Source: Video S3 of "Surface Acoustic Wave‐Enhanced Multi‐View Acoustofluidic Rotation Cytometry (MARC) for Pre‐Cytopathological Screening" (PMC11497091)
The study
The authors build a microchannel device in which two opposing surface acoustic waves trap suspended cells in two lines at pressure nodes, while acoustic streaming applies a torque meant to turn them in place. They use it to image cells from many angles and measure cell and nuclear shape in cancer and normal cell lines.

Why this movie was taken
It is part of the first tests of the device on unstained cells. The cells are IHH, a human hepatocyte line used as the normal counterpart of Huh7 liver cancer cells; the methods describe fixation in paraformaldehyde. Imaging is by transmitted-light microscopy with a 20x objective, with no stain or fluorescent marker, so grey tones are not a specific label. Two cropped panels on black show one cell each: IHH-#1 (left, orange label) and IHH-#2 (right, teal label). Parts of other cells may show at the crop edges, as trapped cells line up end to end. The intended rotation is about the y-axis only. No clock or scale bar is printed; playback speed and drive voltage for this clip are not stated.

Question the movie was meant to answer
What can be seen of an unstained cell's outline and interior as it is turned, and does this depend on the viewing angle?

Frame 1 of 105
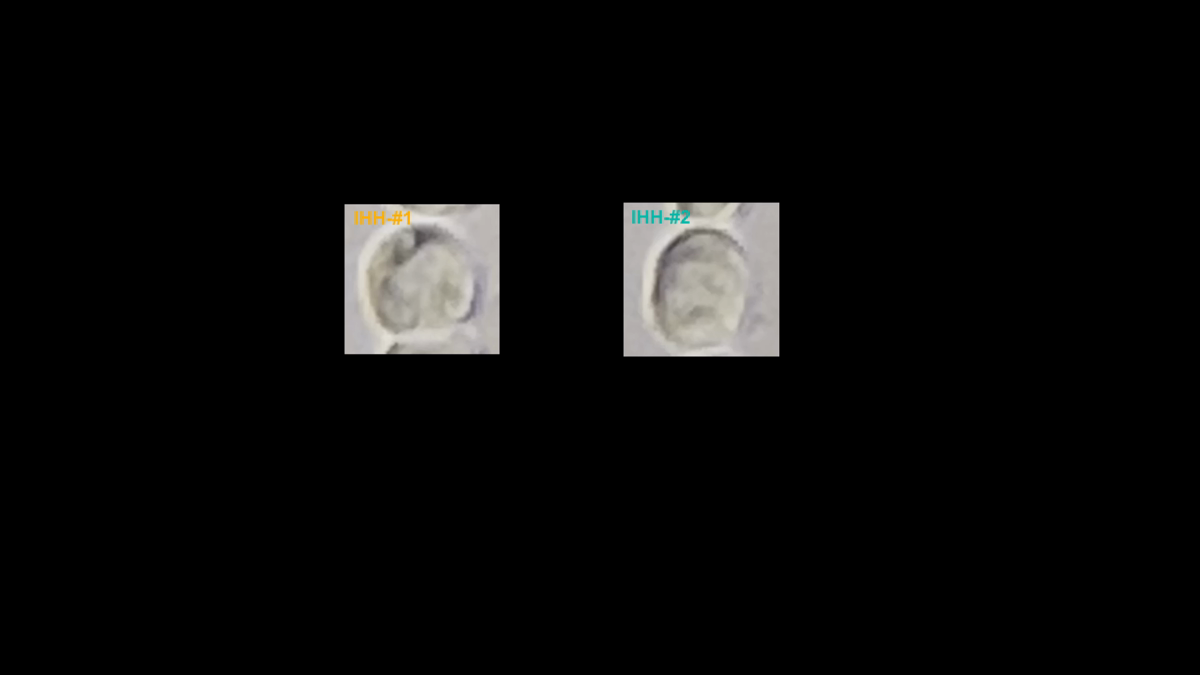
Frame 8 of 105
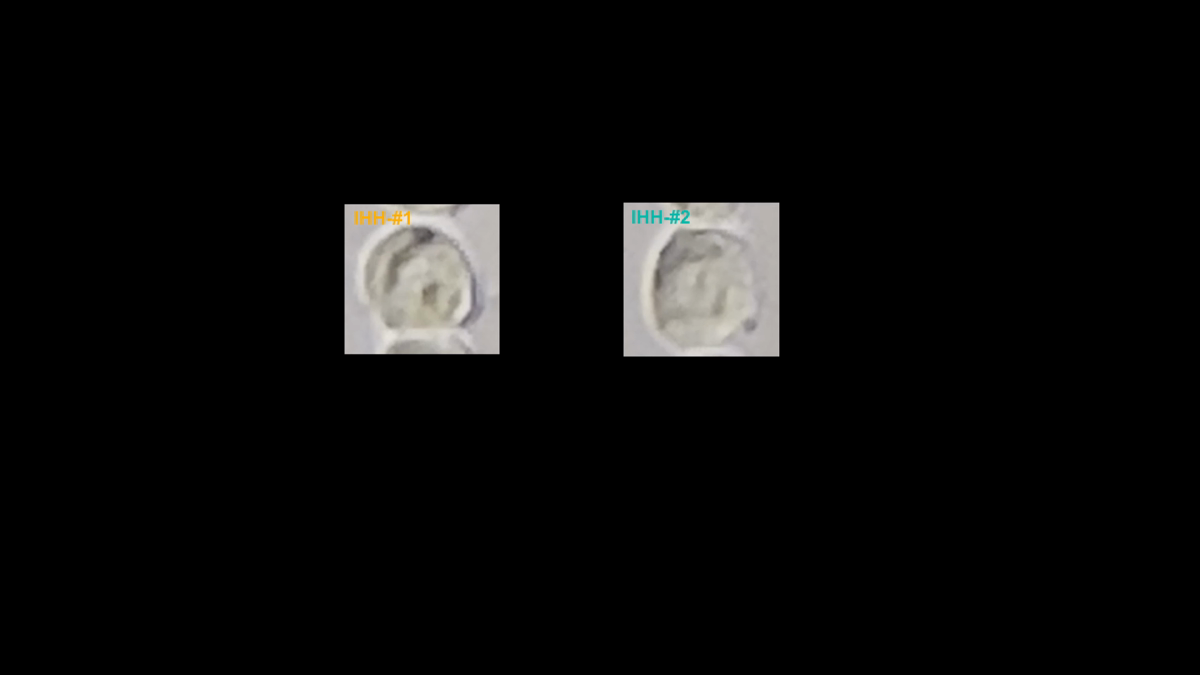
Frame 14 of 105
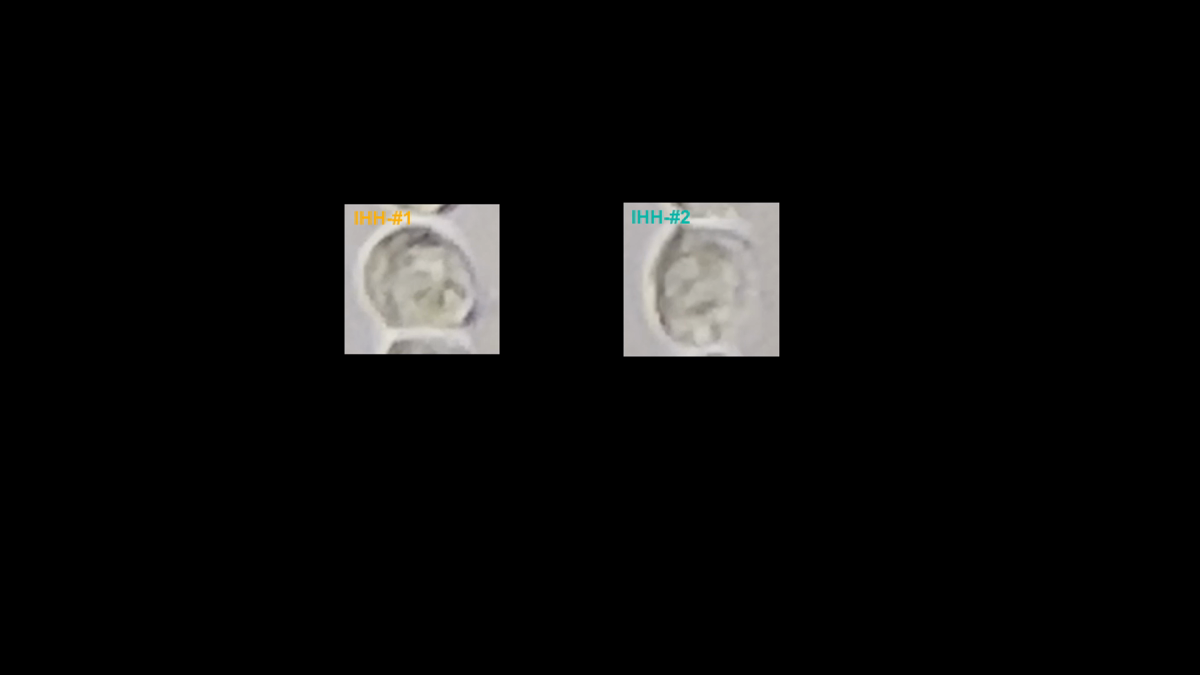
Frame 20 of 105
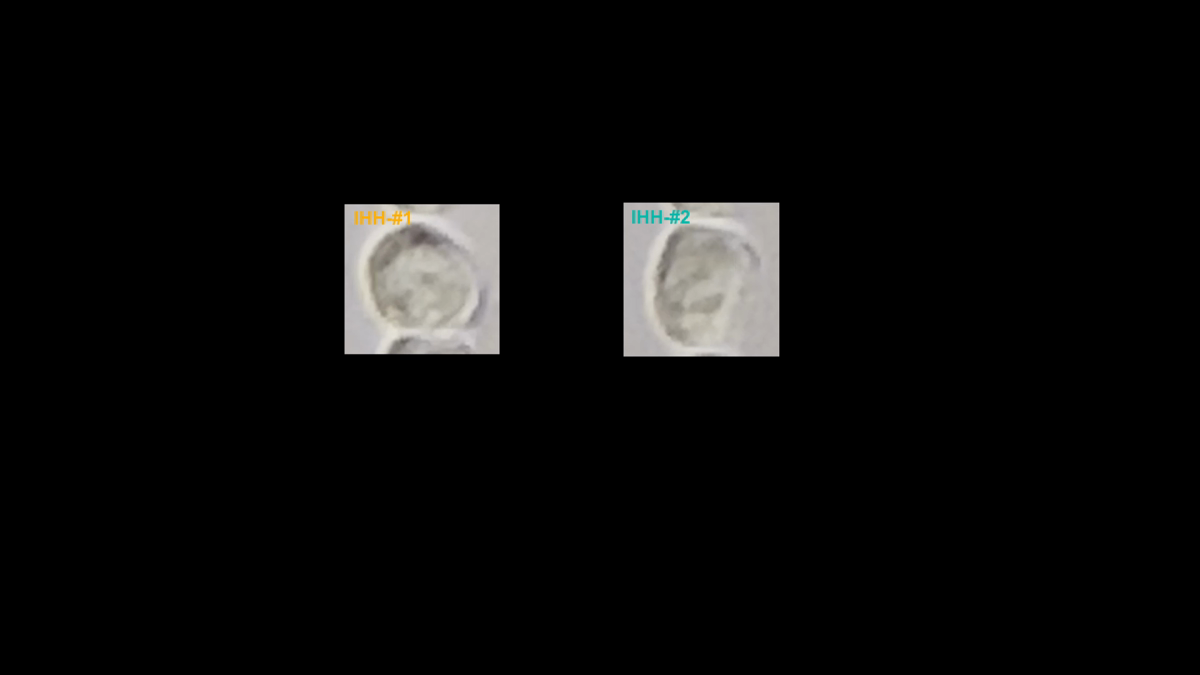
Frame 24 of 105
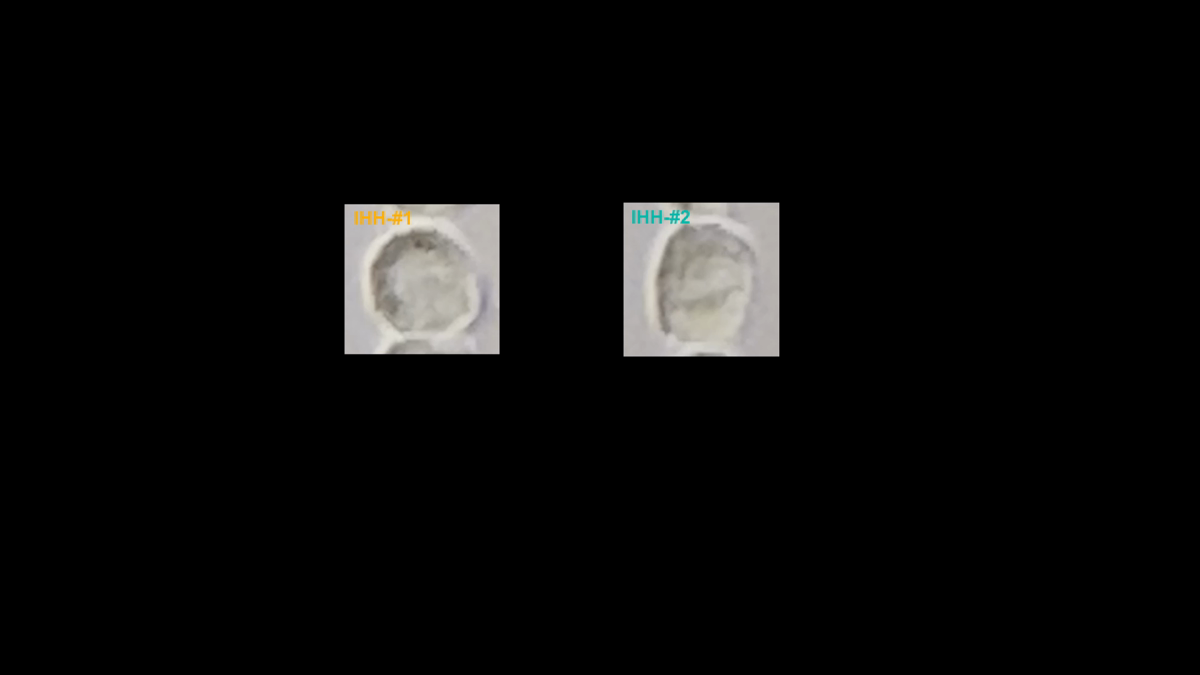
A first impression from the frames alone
A small clear lobe or vesicle beside the dark polar patch changes sides half a turn later. At frames 1-3 and 69-75 a small pale rounded area lies on one side of the dark polar patch. At frames 33-39 and 102-105 a pale area with a shaded lower edge lies on its other side. The two sets differ by about 35 frames, half of the 69-70-frame turn, as expected for one clear structure circling close to the axis. The notes mention the pale lobe and the polar patch but do not link these views. Inference: the pole carries a paired clear and dense structure, such as a vacuole, lipid droplet, bleb, or retained apical lumen next to clustered organelles. Hepatocytes are known to form apical lumens between or inside cells, so a polar location facing a neighbour is worth testing, although nothing here identifies it as apical.

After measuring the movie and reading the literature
Pale areas flank a dark cell cap
In one unstained fixed liver-line cell, filmed for about one and a half turns, pale areas appear on opposite sides of a dark cap about half a turn apart and come back on the next turn, but whether they are one travelling body or separate gaps is not settled.

In one fixed, unstained IHH cell (1 of 2 in the movie), pale areas appear on either side of a dark patch at the upper pole as the cell turns. The first reader proposed one clear structure circling near the axis. The test that would decide this is inconclusive, so the number and nature of the bodies remain untested.

The views are real and repeat. The cell looks most like itself after 71 frames. Left pale contrast is strongest at frames 69-71 and at frame 1; the right is strongest near frame 35 and returns at 99-105. The signals correlate between turns at 0.81 and 0.64, and the fitted peaks are 36 frames apart. The fits are modest: each explains about a third of the variance, the left one prefers a 75-frame period, and half-turn anticorrelation is weak. The dark patch swings with the 71-frame turn, so it probably belongs to the cell, although the fitted centre used to measure it also moves.

I lean, at even odds, to separate pale windows in a cap of cytoplasm over an off-centre nucleus. A body rightmost at frame 35 should then move left, yet the right-hand features stay or drift right until about frame 54, and two are detected together in most of frames 40-55. Blobs appear on both sides in 6 of 105 frames, mainly 60-63.

Several results go against this. Coexistence survives a stricter threshold only at frame 78 and is not repeated there at frame 7. In the second turn the right blob drifts slightly left. A circle fits the 83 stronger detections with R2 0.73, and 69 of 83 fit a consensus circle, though with a tolerance half its radius. The better fit of two fixed places (rms 0.112 against 0.163) is not a fair test, because sides were assigned from position. One body stays possible at about 0.30. Fixed oblique shading and fringes beside the dense patch may explain part of the contrast.

The paper shows these cells in Figure 3c.V and reports that a nuclear outline comes and goes with angle; that identification was made without stain and is the authors'. It does not mention the pale areas in the passages read. Angle-dependent, repeating interior views of rotated unstained cells are already known. What is left as new is small: where two pale areas lie in one cell.

Nothing identifies a vacuole, droplet, bleb or lumen. The cells were trypsinised and fixed, and the trap sets which neighbours touch, so facing a neighbour does not suggest an apical pole (inference). The other three movies are Huh7 at smaller size and cannot test this. A focus series with lipid, membrane and nuclear stains would.

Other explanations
(1) One clear body circling near the axis, about 0.30. For: 36-frame separation; circle R2 0.73 on all 83 strong detections (rms 0.13), and a consensus circle (centre -0.08, radius 0.23, rightmost frame 41) takes in 69 of 83 (rms 0.06). Against: the 0.12 tolerance is half the radius; no continuous crossing is tracked; right-hand drift disagrees. The rms of 0.163 (circle) against 0.112 (two constants) on all blobs is not a fair contest, because sides were labelled from the positions themselves; I no longer count it as strong evidence. (2) Optical effect, about 0.20: oblique shading fixed in the lab frame (dark upper-left, bright right edge in both cells), or a bright fringe beside a dense patch and the contacting neighbour. For: pale areas abut the dark patch, and two fixed places that fade in and out would look like this. Against: appearance follows the 71-frame turn, so the cell's own structure must contribute. No evidence separates vacuole, lipid droplet, bleb or apical lumen.

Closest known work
Nearest: the source, PMC11497091 (opened): same cell and movie, intermittent nuclear outline; what is left as new is only that pale areas flank the dark cap about half a turn apart in this one cell. PMC11364901 (opened, passages): acoustically rotated unstained cells in bright field, feature tracking and periodic frame correlation; other cell types, no polar lobe in the passages read. PMC10762230 (opened, passages): brightfield rotation tomography of HL60 cells with features followed against angle. PMC5118789 (opened, passages): lipid droplets in Huh-7 by 3D refractive index, which shows the kind of measurement needed to identify a droplet. PMC8637150 and PMC4582071 (not opened, abstracts in search): hepatocyte apical lumens form between cells; no link to single fixed IHH cells found.

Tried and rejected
Left-minus-right brightness was dominated by fixed shading (R2 0.28). A purely fixed shadow for the dark patch is unlikely because it swings with the turn, with the centre-fitting caveat. First crops missed the panel. The control using the strongest dark granule failed on all points (R2 0.32, detector switched objects); a consensus of 61 of 104 gave radius 0.53 and R2 0.99, but R2 is high by construction of the inlier set, so the method's sensitivity is only weakly supported. A check stopped with an error after one radial band; other bands were not tested. My first draft gave 0.60 to separate windows and leaned on an unfair rms comparison; both were reduced.

